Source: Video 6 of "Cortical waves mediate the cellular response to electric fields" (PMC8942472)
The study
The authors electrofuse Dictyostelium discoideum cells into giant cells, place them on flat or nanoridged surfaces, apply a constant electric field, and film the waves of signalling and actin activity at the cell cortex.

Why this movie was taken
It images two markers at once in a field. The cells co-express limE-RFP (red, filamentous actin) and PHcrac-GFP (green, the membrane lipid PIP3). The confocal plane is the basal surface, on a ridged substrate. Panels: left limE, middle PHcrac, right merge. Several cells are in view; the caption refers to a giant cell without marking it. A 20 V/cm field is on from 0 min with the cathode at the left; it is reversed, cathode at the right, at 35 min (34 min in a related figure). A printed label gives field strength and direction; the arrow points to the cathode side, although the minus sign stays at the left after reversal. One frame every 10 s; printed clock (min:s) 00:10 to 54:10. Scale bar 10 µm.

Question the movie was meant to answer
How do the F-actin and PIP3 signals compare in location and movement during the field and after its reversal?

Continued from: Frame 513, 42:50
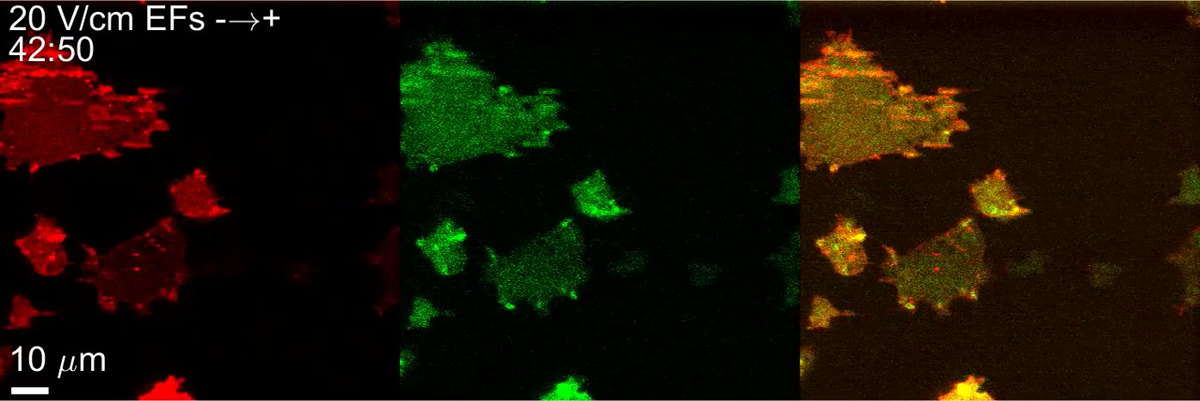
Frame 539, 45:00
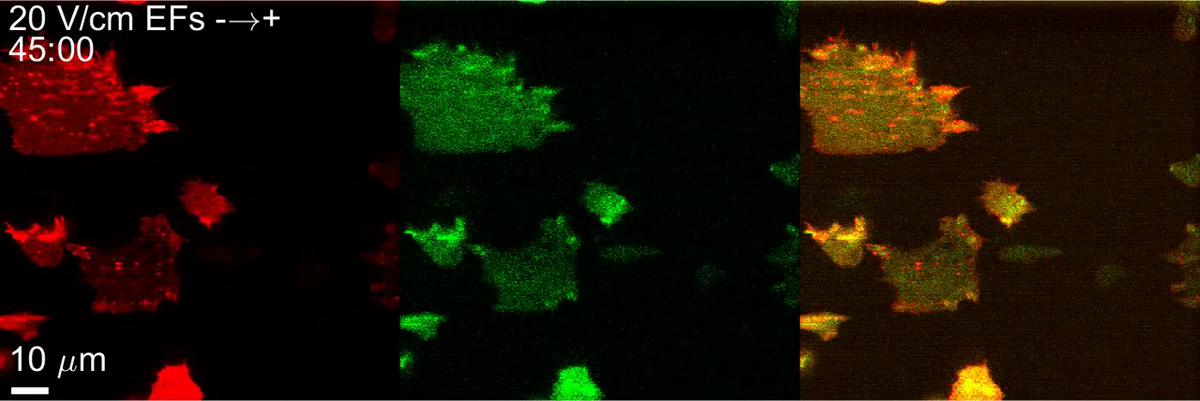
The giant cell fires another round of waves behind its cathode-facing tip, then lets much of its basal cortex go quiet. From 43:10, ridge-aligned F-actin and PIP3 streaks fill inward from the tip, densest around 43:50 to 44:10. By 44:40 most PIP3 streaks have faded while actin breaks into scattered puncta, probably because the lipid signal ends first and some actin outlasts it or belongs to PIP3-independent adhesion sites. The tip narrows to two main actin-rich lobes and gains only about 2 µm. The lower anode-facing corner draws inward and smooths, so rear withdrawal now accompanies the cathodal bias, although the upper margin stays active in both markers and grows spikes across the field.

The freed small cell's cathode-side patch becomes a bright streak, then fades by 44:40, so alignment there is also transient. The small anode-side cell instead gathers both markers along its upper edge, which opens into two horns, perhaps competing pseudopods or a cup.

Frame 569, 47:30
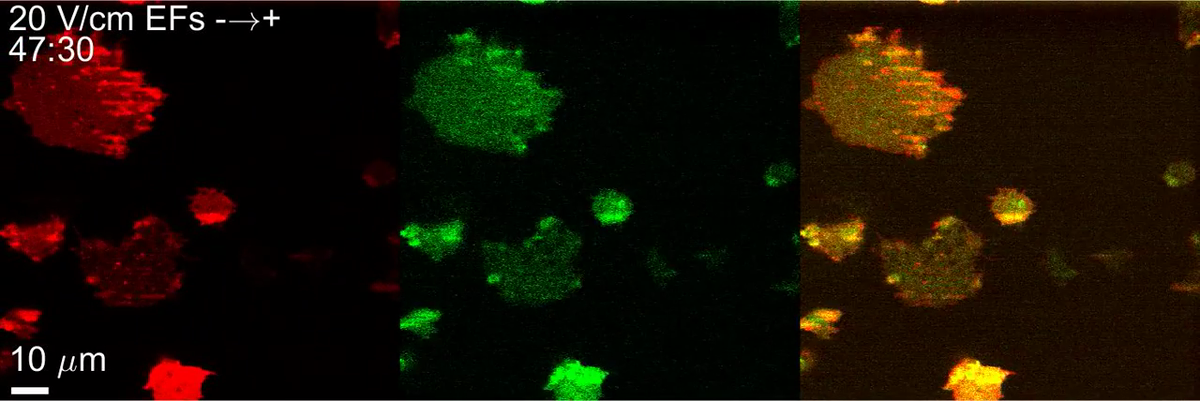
The giant cell finally commits to a single cathode-facing front, about 13 min after the label changed, by recruiting the cortex between its competing active zones. From 45:30, ridge-aligned streaks fill the space between the two tip lobes. They spread along the upper shoulder by 46:10 and to the lower corner by 46:40, so activity spans nearly the whole cathode-facing side at 47:30. Probably excitation spreads sideways, or adjacent patches fire where the field has lowered the threshold.

The old anode-side front stays quiet and rounds up, its upper corner withdrawing by roughly 5 µm, while upper-margin activity breaks into knobs confined mostly to the cathode side. The foremost tip does not advance, so rear withdrawal currently outpaces protrusion.

PIP3 and F-actin share the front's extent, but actin forms sharper streaks and PIP3 peaks in small spots, including the new lower corner.

The small anode-side cell's bright upper band splits into patches at opposite corners, so it remains unaligned. The mid-sized neighbour withdraws its thin process toward that cell.

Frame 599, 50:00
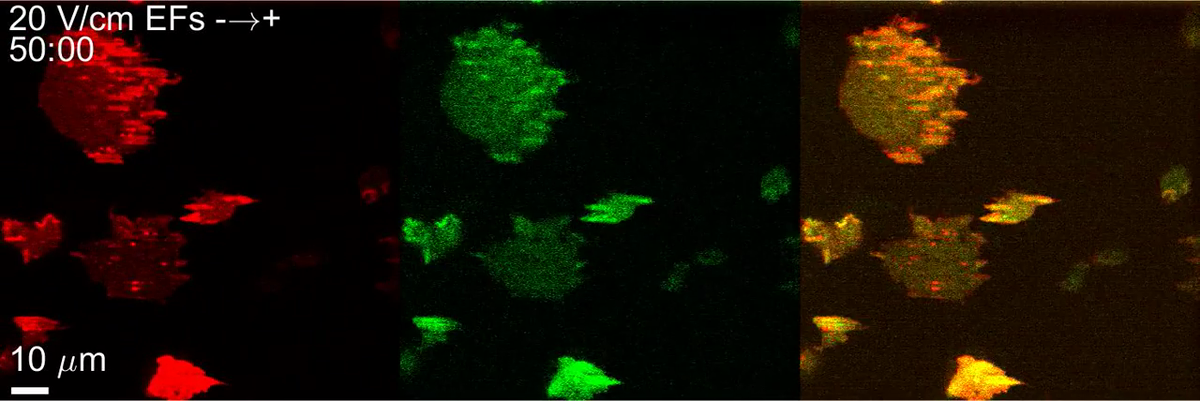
The giant cell consolidates its single cathodal front and now moves mainly by pulling up its rear. F-actin streaks stay along the cathode-facing side, reaching back to about mid-cell and thickening at the lower corner by 48:50, while PIP3 fills the upper part of this zone more evenly. The quiet anode-facing margin withdraws smoothly by about 8 µm, with only sparse actin puncta, whereas most of the front gains little beyond a projection of a few micrometres after 49:30. The cell therefore shortens along the field, consistent with rear contraction, probably by myosin II, outpacing protrusion split among ridge-guided lobes.

The freed small cell also responds: it keeps a patch of both markers along its lower edge, already strong at 47:30, and from 48:50 to 49:30 a tip extends about 5 µm toward the cathode. Shorter prongs grow toward the anode, so ridges shape this elongation as well. The mid-sized neighbour keeps actin puncta, but PIP3 across its base is nearly uniform, again separating puncta from PIP3-driven protrusion.

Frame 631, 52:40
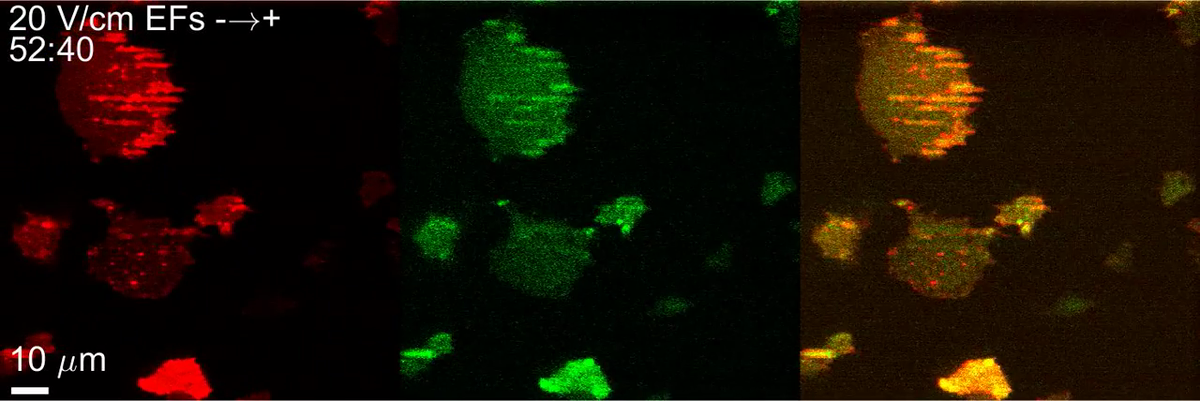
The giant cell sustains its cathodal front and now moves more as a unit: the quiet anode-facing rear withdraws smoothly by about 5 µm, while the front gains a few micrometres. F-actin streaks extend back along the ridges to about mid-cell, then thin by 52:10 into fewer, longer lines, the strongest matched by PIP3. Some cortex between them probably becomes refractory while neighbouring strips keep firing. The lower-margin patch, which still competed at 50:00, shrinks to a remnant by 52:10, although upper-margin activity persists.

The freed small cell withdraws its cathodal tip by 50:30, so that response was transient. It then fires a central streak of both markers, which gives way to PIP3 spots near the mid-sized neighbour as a projection from that cell reaches it, perhaps through renewed contact. The neighbour withdraws its tapered anode-facing tip by about 51:20, but extends another thin process from its upper anode-side corner that still stands at 52:40. It retains PIP3-poor actin puncta. The small anode-side cell loses its horns and keeps an actin-rich patch along its upper edge.

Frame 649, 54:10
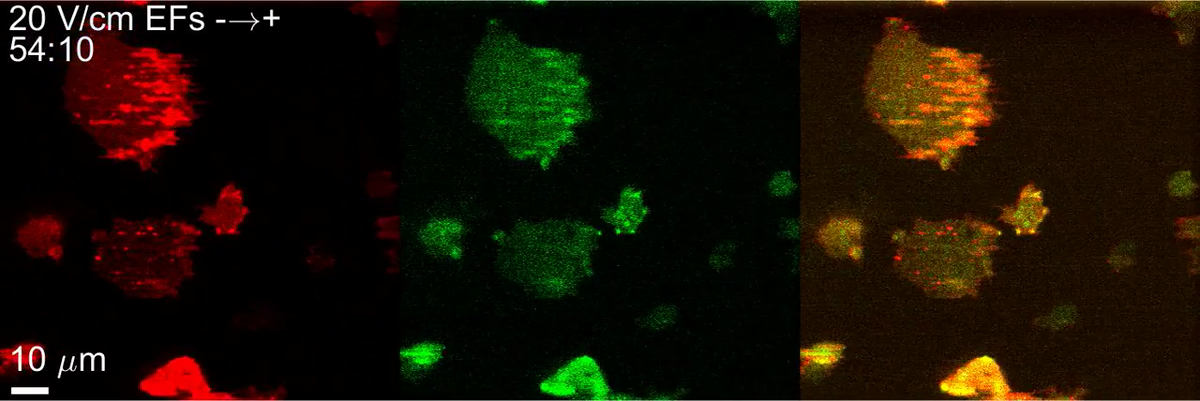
The giant cell keeps its front facing the new cathode to the end of the recording, drawing its cortical activity closer to that edge. The long interior F-actin streaks shorten and break up from 53:10, while actin at the edge thickens into a nearly continuous band by 53:50. Older waves are probably dying behind the edge while the field keeps favouring new firing there. The front and rear both shift a few micrometres toward the cathode, and the lower rear margin smooths. From 53:10 a small projection carrying both markers grows across the field at the lower corner, so the bias remains probabilistic.

PIP3 and F-actin repolarise to the same side, but PIP3 is more diffuse and actin more sharply ridge-aligned.

The mid-sized neighbour loses its remaining upper anode-side process by about 53:50 without gaining a cathodal front. Its contact with the freed small cell also parts, and that cell elongates across the field with PIP3 spots around its edge, showing no stable cathodal polarity.

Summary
Each Dictyostelium cell has an excitable cortex. Patches enriched in PIP3 and F-actin fire, spread, then fade, probably into refractoriness, while ridges draw them into streaks; the giant cell's actin pattern is half replaced in about a minute. The field appears to bias where firing succeeds, probably by lowering its threshold toward the cathode. At 00:10 the giant cell had scattered patches. From 13:00 to 14:40 its anode-side tail withdrew, and by 16:50 a broad cathodal front had formed. That front fragmented, competed with a lower-margin zone (20:20), split (28:50), then regrouped (32:50); meanwhile the cell's centre moved about 30 µm toward the first cathode. After the label reversed at 34:00, the old front persisted and even revived (38:20), while a new cathode-facing shoulder grew from 34:40. The brightest F-actin moved to the new cathode half at about 43 min and the brightest PIP3 by about 44:40, and by 47:30 one front spanned that side as the former front withdrew. The visible cell body turned at about 41 min and had moved about 16 µm toward the new cathode by 54:10. Smaller cells responded transiently or inconsistently. The clock may miss about a minute at 34:20, where all cells change and brighten at once, and the giant cell's old front lay partly outside the recorded area until about 46 min; both limit what can be said about the switch.

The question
PIP3 and F-actin largely share the giant cell's protrusive zones, favour the first cathodal side most strongly at 16:00 to 19:00 and more weakly later, and gather on the opposite side from about 45 min. Both therefore repolarise, by gradual replacement of fronts rather than an immediate turn. Their match is incomplete: it is close before reversal and after 48 min (pixel correlation about 0.8) but looser during the turnover (about 0.5 to 0.7 from 38 to 46 min). Actin forms sharper streaks and rear puncta, whereas PIP3 is more diffuse and sometimes fades first (40:50, 44:40). Overall, neither marker leads by an interval that 10-s frames resolve. The movie answers clearly for shared location and eventual reorientation in this one giant cell. It answers only partly for movement, because it cannot separate travelling waves from new patches firing nearby. It has no field-free period, but a field-free giant cell on ridges (Video 3) also shows ridge-aligned streaks and a lasting, PIP3-poor actin band at its edge, so those features do not need the field.

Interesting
1. The old front refilled and advanced at 36:40 to 38:20, after reversal. Local feedback could give the front a memory. The revival is fairly clear, the cause is not. Ordinary Dictyostelium cells need about 4 min to shift F-actin after reversal and about 9 min to lose it once the field stops [PMC7500600]; this giant took about 9 min, and another on ridges (Video 9) was similarly slow. Reverse the field after different exposure times, with PI3K or actin assembly inhibited, and measure the delay against cell size.

2. The mid-sized neighbour kept actin puncta with little PIP3 (45:00, 54:10) and never held a stable front. The apparent front at its side around reversal was a small cell attached to it. The puncta may be adhesion or endocytic sites independent of waves. I am confident of the mismatch, not of their identity. Co-image paxillin or clathrin with limE, and inhibit PI3K.

3. The giant cell held polarity for minutes, whereas small cells gained and lost it. A larger cortex might average out random firing, but contacts, reporter level and the small sample could also explain this. I hold it weakly. Compare many isolated single and fused cells, on flat and ridged surfaces, with and without the field.

